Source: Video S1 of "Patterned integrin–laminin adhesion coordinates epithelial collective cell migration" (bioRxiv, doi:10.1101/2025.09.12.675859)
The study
The authors use the zebrafish posterior lateral line primordium (pLLP), a cohesive cluster of cells that migrates along the trunk and deposits neuromasts linked by a chain of interneuromast cells. They test what integrins (receptors for the extracellular matrix) and laminin do in this collective migration, using mutants.

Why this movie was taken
To compare live pLLP migration when integrin alpha subunits are lost singly or together. Four embryos are stacked, labelled in the frames; top to bottom: sibling with all three genes wild-type; itga3b-/-; itga3b-/-;itga6b-/- double mutant; itga3a-/-;itga3b-/-;itga6b-/- triple mutant. All carry cldnb:GFP, a membrane GFP (shown in white) that marks the lateral line and also labels skin and kidney. Spinning-disc imaging at 28°C, 20x objective, z-stacks with 5 µm spacing, probably shown as maximum projections; one frame every 10 min. The printed clock runs from 00:00 to 14:30 h; the legend says imaging began around 26 hpf (the main text says 30 hpf). Scale bar 100 µm.

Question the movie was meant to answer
Do the position, speed and shape of the pLLP over time differ between these genotypes, and if so how?

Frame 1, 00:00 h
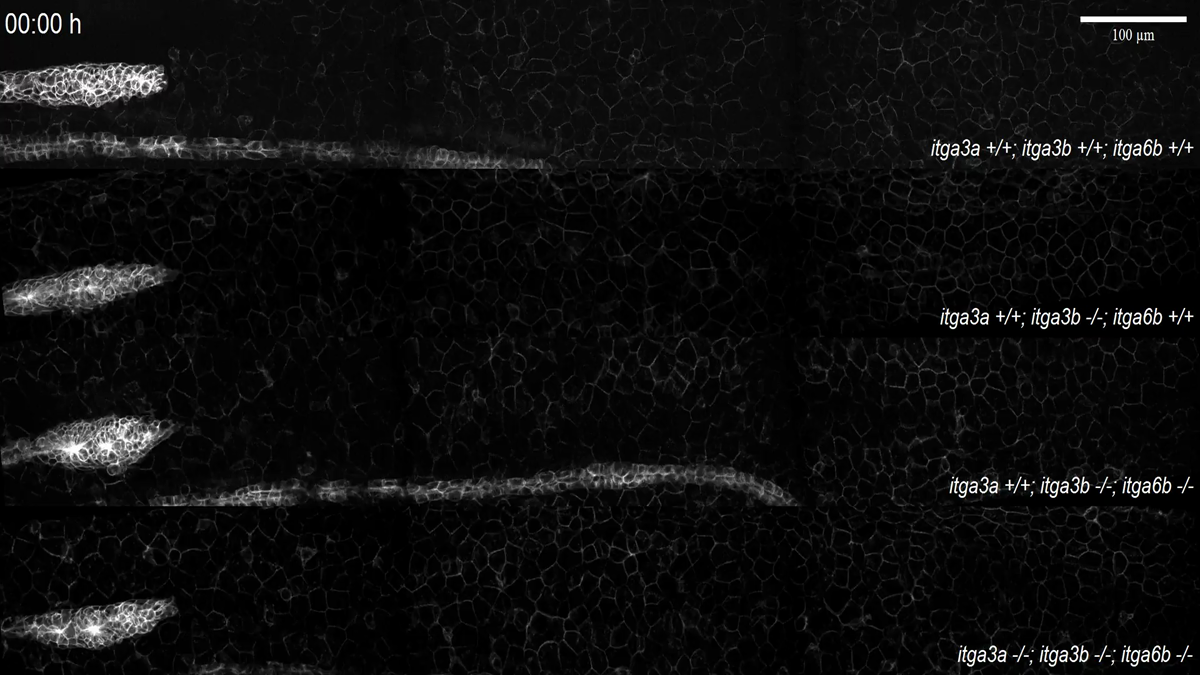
The posterior lateral line primordium is a cohesive cluster of roughly a hundred cells that crawls tailward between skin and muscle. In work on wild-type fish, it follows a stripe of the chemokine Cxcl12a: Cxcr4b drives movement, while Ackr3b clears the ligand at the rear, so the cluster sustains its own gradient. Front cells are more mesenchymal; behind them, Fgf signalling organises cells into epithelial rosettes that are deposited as neuromasts. Guidance still needs traction, and integrins containing alpha3 or alpha6 are candidate grips on laminin in the adjacent basement membrane. Removing them singly and together tests whether they are needed and whether they substitute for one another.

At the start, all four primordia are assembled, with their fronts at nearly the same axial level, so later separation can be read as differences in progress. Cldnb:GFP outlines tightly packed cells, and bright foci where membranes converge mark the constricted apices of rosettes, clearest in the double mutant. Even the triple mutant has therefore built a cohesive, patterned cluster, although maternal product could contribute. The double mutant's primordium looks broader, but one embryo and one time point cannot establish a defect. Ahead lies only large polygonal skin cells; the ventral epithelial tube is probably pronephric duct.

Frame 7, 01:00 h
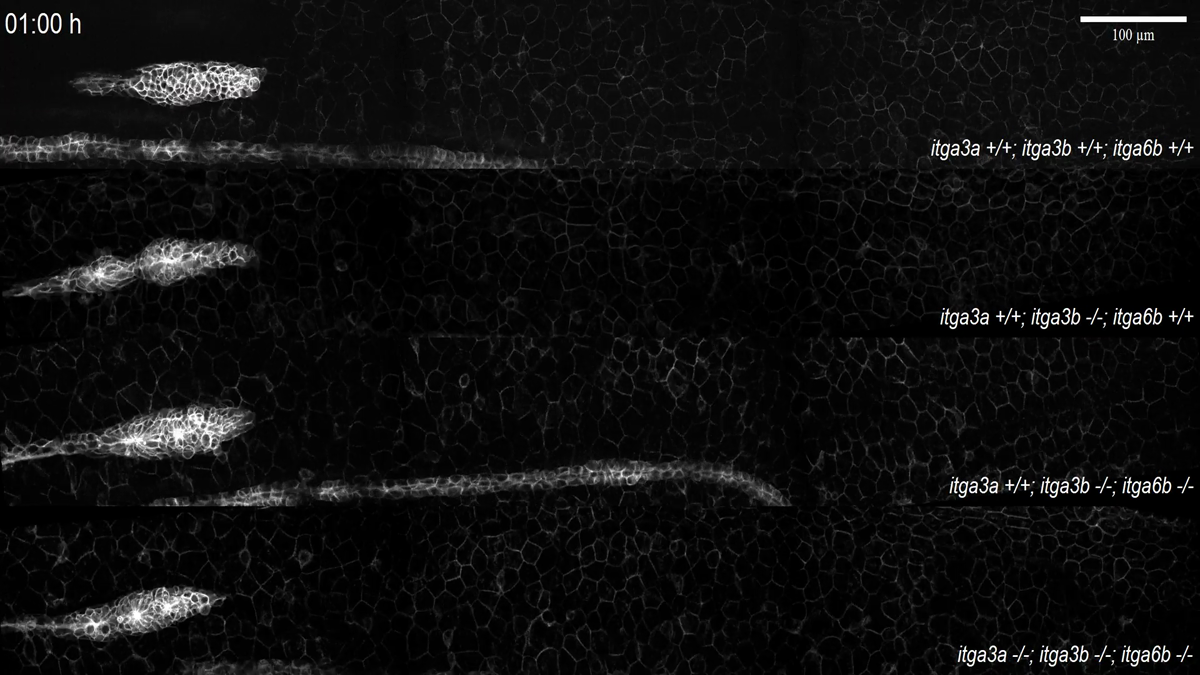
The integrin-deficient primordia can migrate, but the triple mutant is already falling behind. Over this hour the wild-type front advances about 90 µm, the itga3b single and the double mutant about 70 µm each, and the triple about 45 µm. The triple's shortfall builds steadily, with no stall, which fits weaker traction per unit time better than lost direction, since the cluster still heads tailward. Alpha3a probably supports movement when alpha3b and alpha6b are missing, and other adhesions may drive what remains. With one embryo each, the smaller gaps could be ordinary variation.

Patterning continues alongside movement. In the itga3b mutant a waist forms between the rearmost rosette and the main body, probably the start of neuromast deposition. The wild type, double and triple mutants draw out narrow trailing files of cells but stay joined. Bright apical foci persist in the triple, so slower travel has not dissolved its rosettes.

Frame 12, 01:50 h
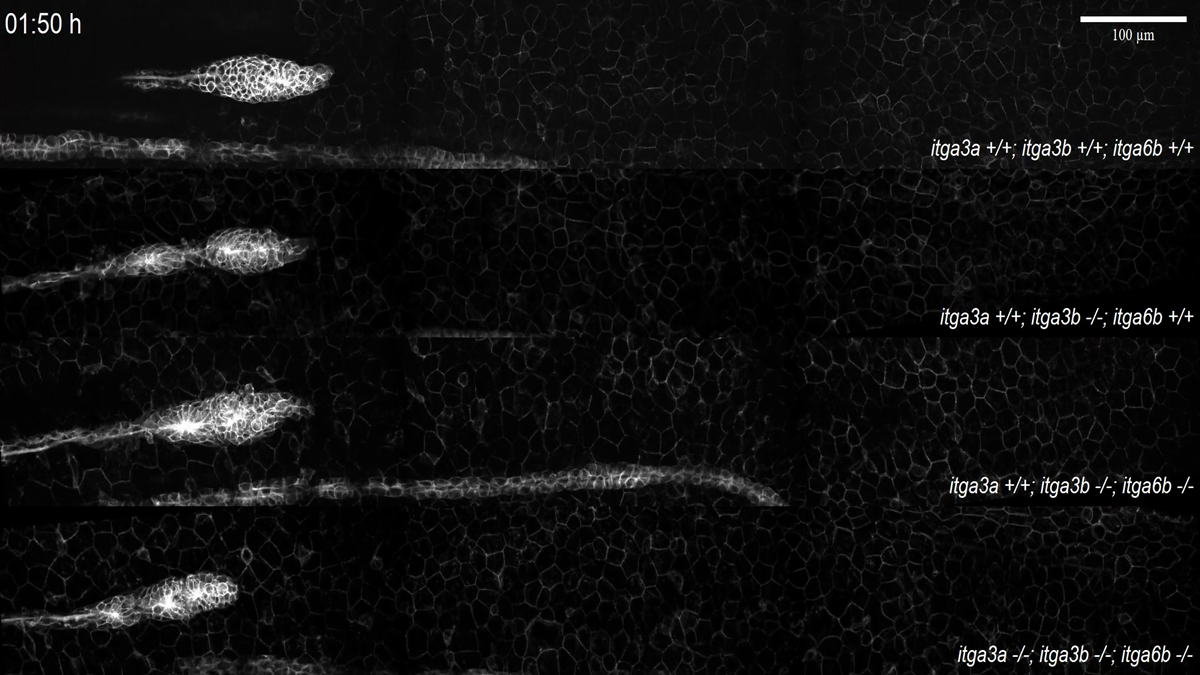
The triple mutant now loses speed outright rather than merely lagging at a steady pace. Its front gains only about 15 µm in 50 min, against about 65 µm in the wild type and just over 50 µm each in the single and double mutants. Its leading cells pull in their tapered tip within the first 10 min and stay blunt, while the rosettes behind move roughly 20–25 µm, so the body closes up on its front. That fits leading cells that extend but cannot hold their grip on the matrix, though weaker front protrusion would look similar.

The double mutant still keeps pace with the single, so losing alpha6b adds little here while alpha3a remains. Rounded cells bulge from the double's front edge, perhaps held less tightly or dividing.

In the itga3b mutant, the rear rosette still moves but about a third more slowly than the main cluster, stretching the waist between them. This supports deposition being underway, but it is not finished.

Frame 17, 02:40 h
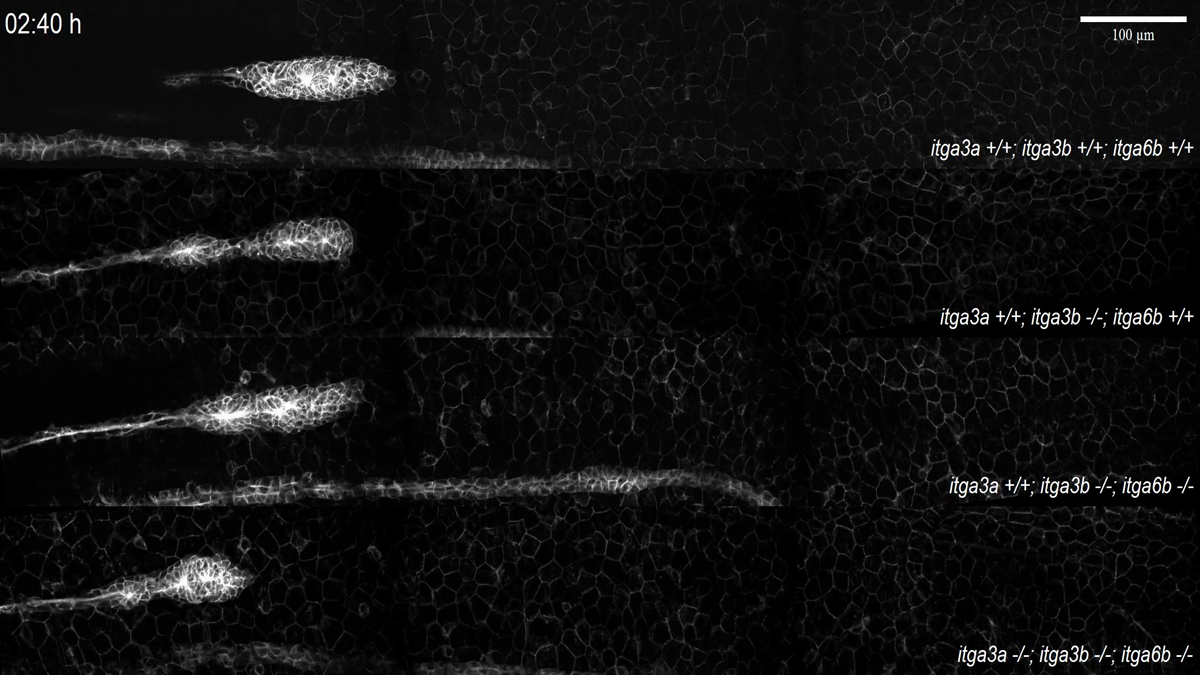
The triple mutant's primordium stays nearly stalled while its cells gather into a compact, rounded cluster. Its front gains only about 10-15 µm in 50 min, mostly near the end, against nearly 60 µm in the wild type and about 50 µm in the single and double mutants. The rear of its main body moves up further than its front, so following cells still move or push in while the leading edge gives little ground. Published work reports stronger traction under trailing than leading cells (cited in PMC13405218), so some rear drive may survive here. Weak grip, with cohesion and cortical tension rounding the group, would explain the shape, but a protrusion defect is still possible.

The itga3b mutant also turns blunt after about 02:10 as its front slows, while the double keeps a tapered front. The single's front is just entering a dim image seam that could hide a thin tip, so this only hints that blunting is not specific to the triple; the persistent slowdown is more telling.

One small rounded cell at the double's dorsal edge stays put while the cluster moves on, so it was shed or never belonged to it.

The itga3b mutant's rear rosette keeps lagging and the cells linking it to the main cluster thin out, supporting continued neuromast deposition. The triple forms a similar waist, so separation may proceed despite poor migration.

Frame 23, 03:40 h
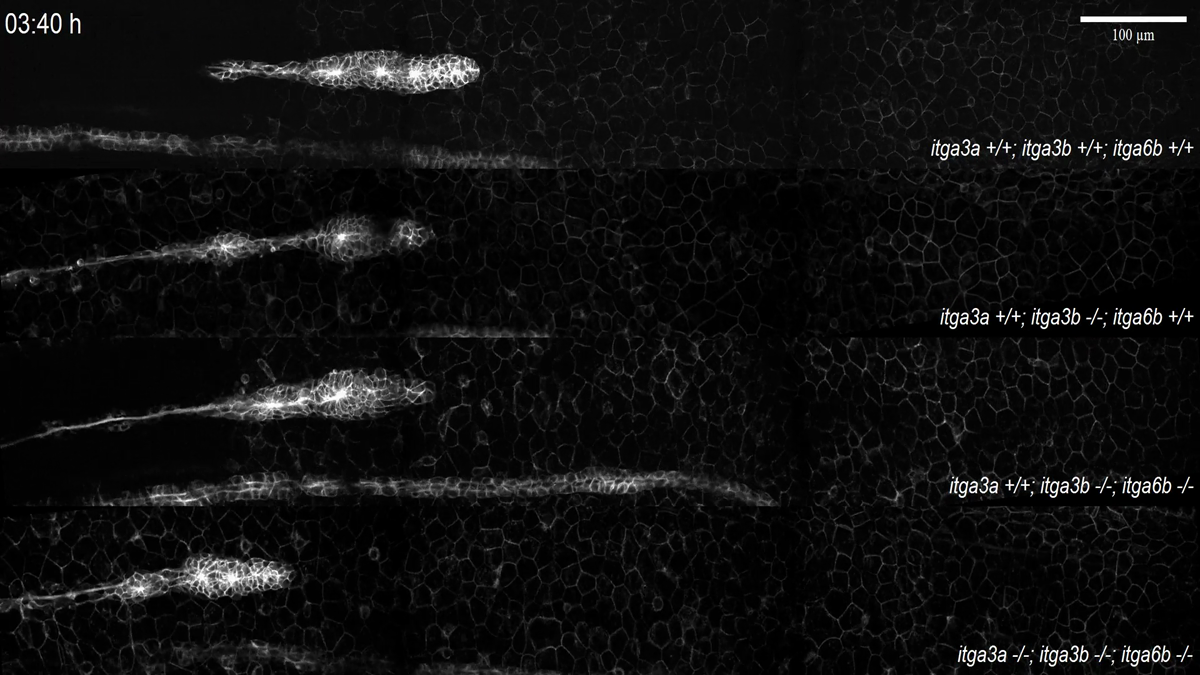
The triple mutant's primordium regains some movement but cannot sustain it. Its rounded cluster pushes out a tapered front within 10–20 min and gains about 20 µm, then adds less than 20 µm over the next 40 min. Its body ends up longer, with several rosette foci. Without alpha3 and alpha6b, the cells can therefore still repolarise and stretch tailward; probably other adhesions give brief, weak grip. The near-stall was a phase, not a final arrest.

Over the hour, the wild-type front gains about 85 µm and the single and double mutants about 70 each, against about 40 for the triple. Alpha3a remains the likeliest support in the double.

The itga3b mutant's apparent split coincides with a fixed dark image seam, so it is not evidence that leaders detached; the sudden appearance of its leaders beyond that seam likewise need not be a jump. Its rear rosette still travels, about 30 µm against roughly 45 for the rosette ahead, so deposition continues unfinished. The wild-type primordium also elongates as its trailing cells slow behind its front.

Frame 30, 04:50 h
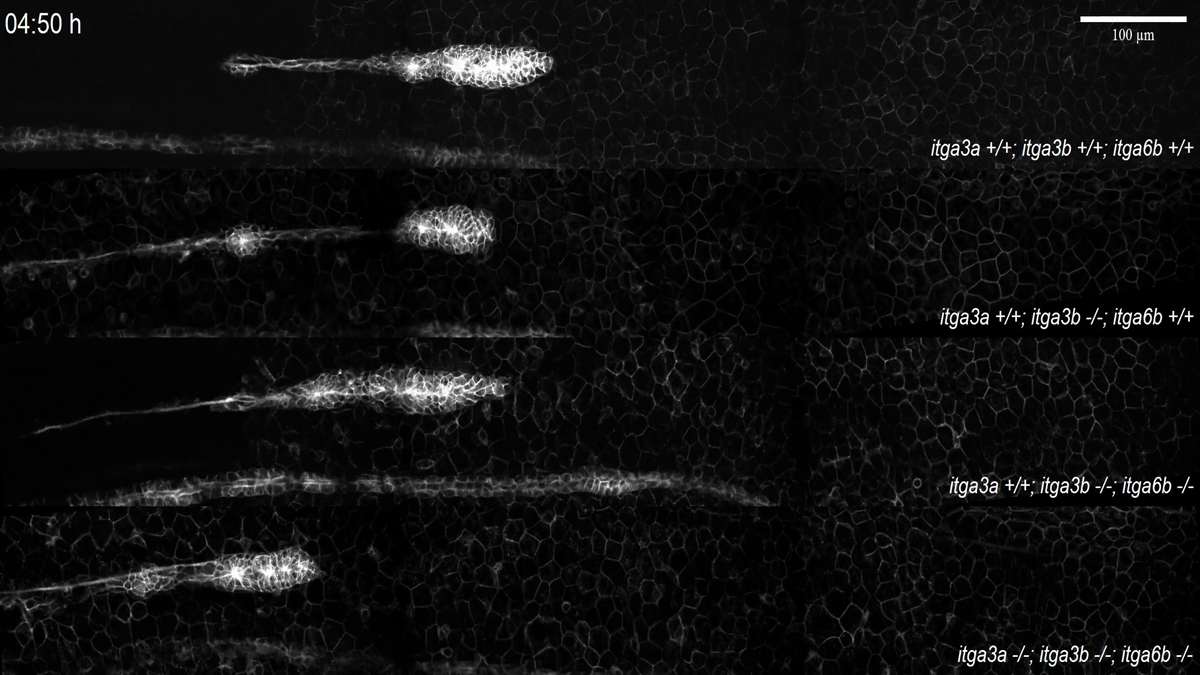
The itga3b mutant now completes what looks like its first neuromast deposition. Its rear rosette creeps about 15 µm and stops by roughly 04:30, while the main cluster travels on, drawing the cells between them into a thin file, probably future interneuromast cells. The rosette keeps one central apical focus, so deposition does not require alpha3b. The main body emerges intact beyond the image seam, confirming that its leaders never detached. The wild type sheds cells at about the same time: a small, loose trailing cluster comes to rest near 04:10, tied to the primordium by a lengthening file.

The triple mutant repeats its brief recovery and near-stall: its front gains about 15 µm by 04:00, then about 10 µm over 50 min. Its trailing rosette is almost stationary, so it too is nearly deposited, and it looks looser with a dimmer apical focus, which may mean weaker rosette organisation or a shift in focal depth.

Over these 70 min, the wild-type and double-mutant fronts each gain about 70 µm, the single's about 60 and the triple's about 25. The double matching wild type while its body lengthens argues against a simple graded loss, and keeps alpha3a as the likely compensator.

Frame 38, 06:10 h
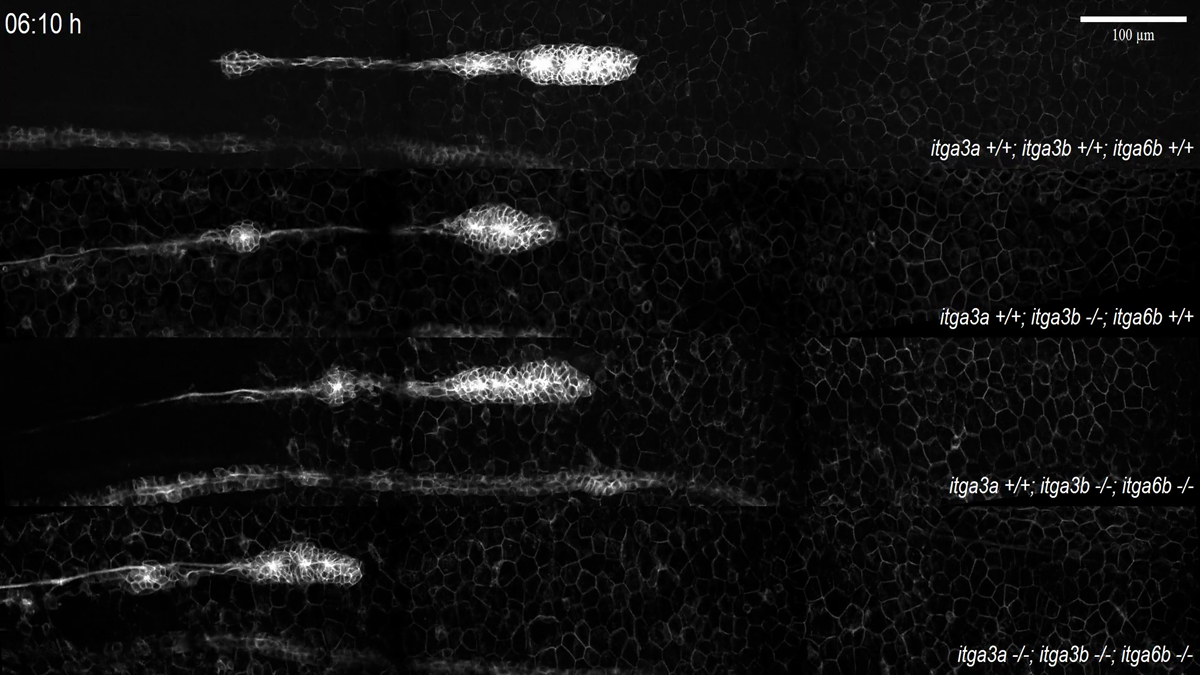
The double mutant now deposits its rear rosette as a compact cluster. The rosette moves about 15–20 µm, stops by about 05:30 and keeps a single apical focus, while the main body pulls away and thins the connecting cells. Stopping this rosette and holding it together therefore needs neither alpha3b nor alpha6b, at least while alpha3a remains.

The triple mutant again moves in bursts. Its front gains about 25 µm in 30 min, not far below the wild type's 30, pauses for 20 min, then adds about 15 µm. Its total is about 40 µm, against 80 in the wild type and double and 60 in the single. Intermittent grip would explain this: cells can move well briefly but fail to sustain it. Its stationary rear rosette now shows a clearer apical focus, which weakens my earlier suggestion of poor rosette organisation.

The itga3b mutant also slows while its front is broad and blunt, then speeds up as it tapers after 05:40, so shape follows speed in this genotype too. The wild-type rear rosette lags its front by nearly 20 µm, probably approaching deposition.

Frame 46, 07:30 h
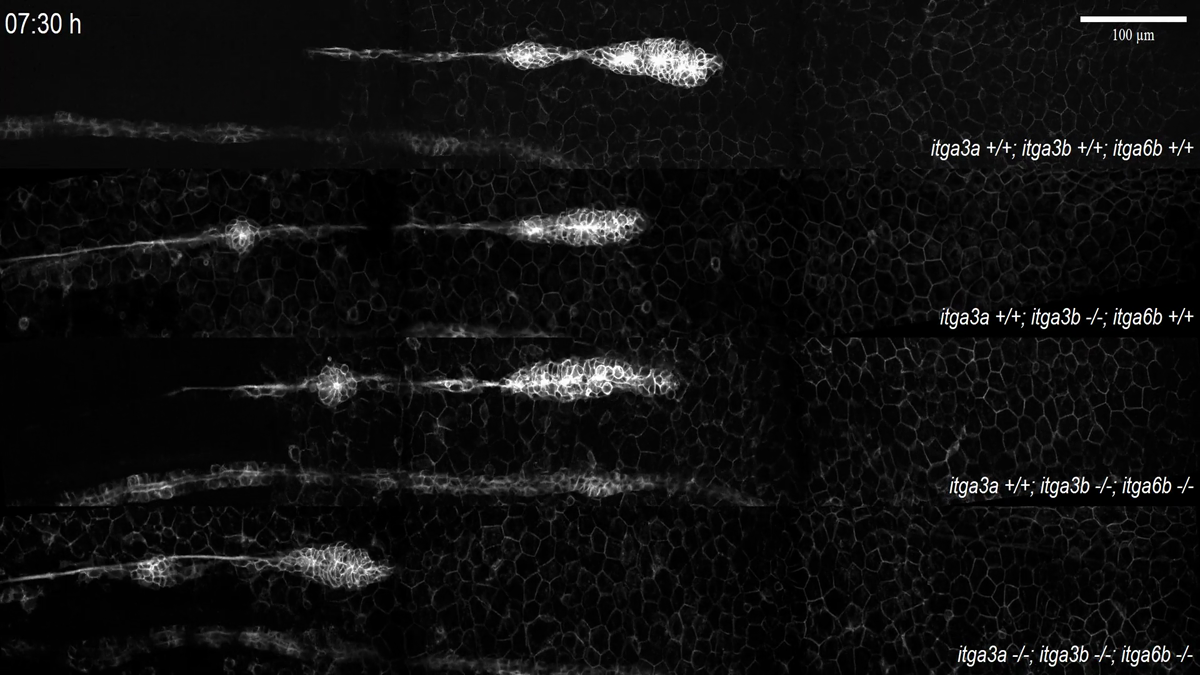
The triple mutant still advances only in bursts, while embryos retaining alpha3a keep moving. Its front gains under 10 µm in 50 min, then nearly 20 in the last 30, against about 80 µm overall in each other embryo. Its body shortens as the rear closes up by roughly 40 µm, so following cells again advance more than leaders; failing grip at the front would explain this, but nothing here reports traction. The itga3b mutant matches wild type now, speeding up as it narrows and lengthens, so its earlier slowing was probably episodic.

Deposition advances in the wild type: the rear rosette moves only about 45 µm and slows near the end, drawing a narrow waist behind the main body. The deposited rosettes of the single and double mutants stay put, with cells arranged radially around one focus, so alpha3b and alpha6b are not needed to hold them there over this period.

Rounded cells persist near the double's front, possibly loosely attached or dividing. The wild type's older, stationary cluster vanishes within one frame together with its linking strand, probably through a focal shift rather than cell loss.

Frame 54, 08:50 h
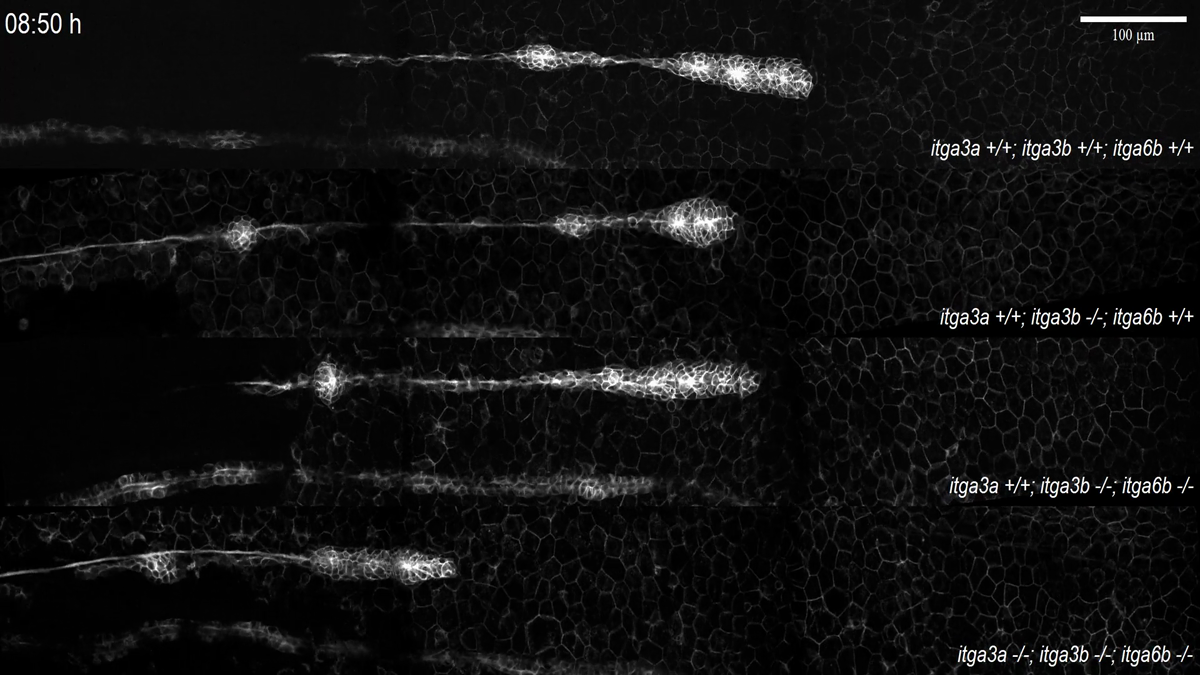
The triple mutant now shows its longest sustained advance so far: its front gains about 60 µm, fastest from 07:40 to 08:00 as leaders taper, then continues more slowly without a clear stall. Its rear rosette gains only about 20 µm, slowing as if nearing deposition, so the body stretches and narrows around several apical foci. Its grip is probably variable, with remaining adhesions sometimes sufficient for steady travel. It is still slowest: the wild type and itga3b mutant each gain about 85 µm and the double about 75.

The wild-type rear rosette stops by about 08:00, completing deposition. The itga3b mutant sheds a second, smaller rosette, which slows sharply near 08:20 but still creeps. Its remaining cluster shortens and rounds, and its front slows from about 60 µm in the first 40 min to 25-30 in the next, perhaps because fewer, more compact cells pull.

One rounded cell at the double's ventral edge has stayed in place since about 07:20 while the cluster moves past it. Lasting over an hour, it is not simply a cell rounding to divide: it was either shed or belongs to the overlying skin. The main body itself stays cohesive.

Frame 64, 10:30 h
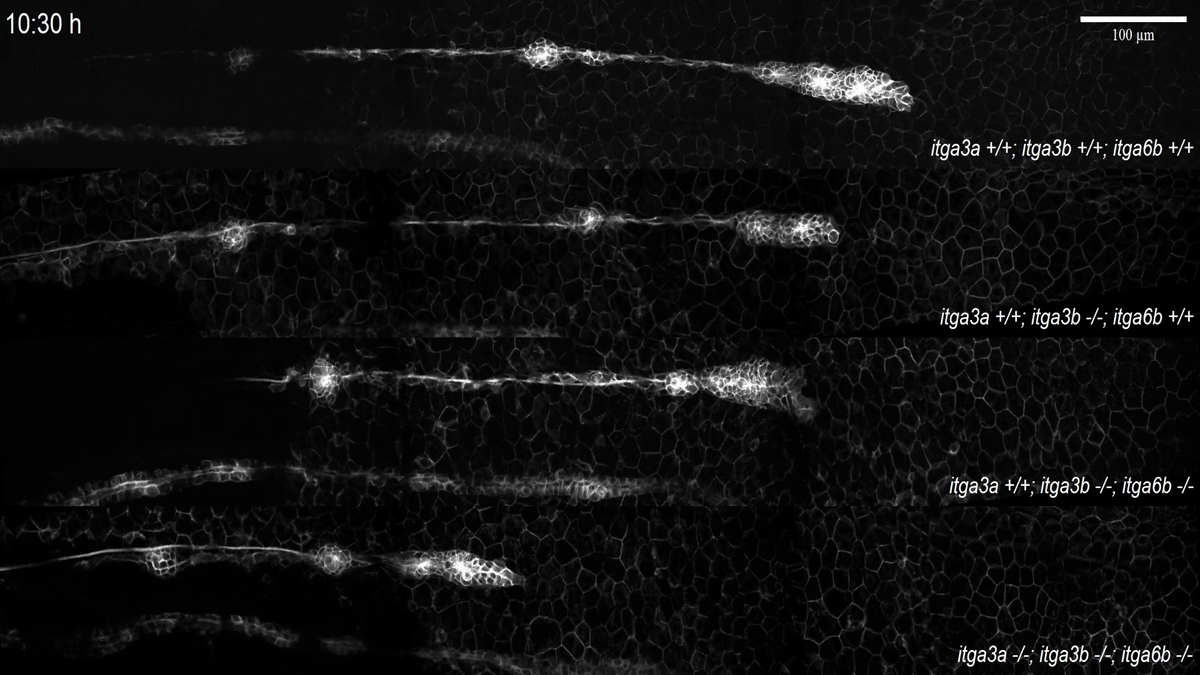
The double mutant now lags clearly for the first time: its front gains about 50-55 µm in 100 min, against 95-100 µm in the wild type and itga3b mutant and about 60 µm in the triple. Its leaders extend as a thin sheet and gain about 30 µm between 09:10 and 09:40, where a dim image seam partly hides them, then barely advance for 40 min while the front broadens and its lower part turns ventrally. Losing alpha6b with alpha3b may make traction or steering less dependable even with alpha3a, though this could be a passing slow phase.

The double's rear rosette separates from the main body and slows, probably starting a second deposition. The triple keeps moving steadily as its body leaves behind a compact rosette, stationary from about 09:10; deposition therefore proceeds without all three alpha subunits.

The itga3b cluster speeds up and elongates despite having shed cells, weakening my idea that small size slowed it. Its second rosette creeps almost 20 µm further and stops only near 10:00. The wild type's vanished cluster reappears in place, supporting a focal shift.

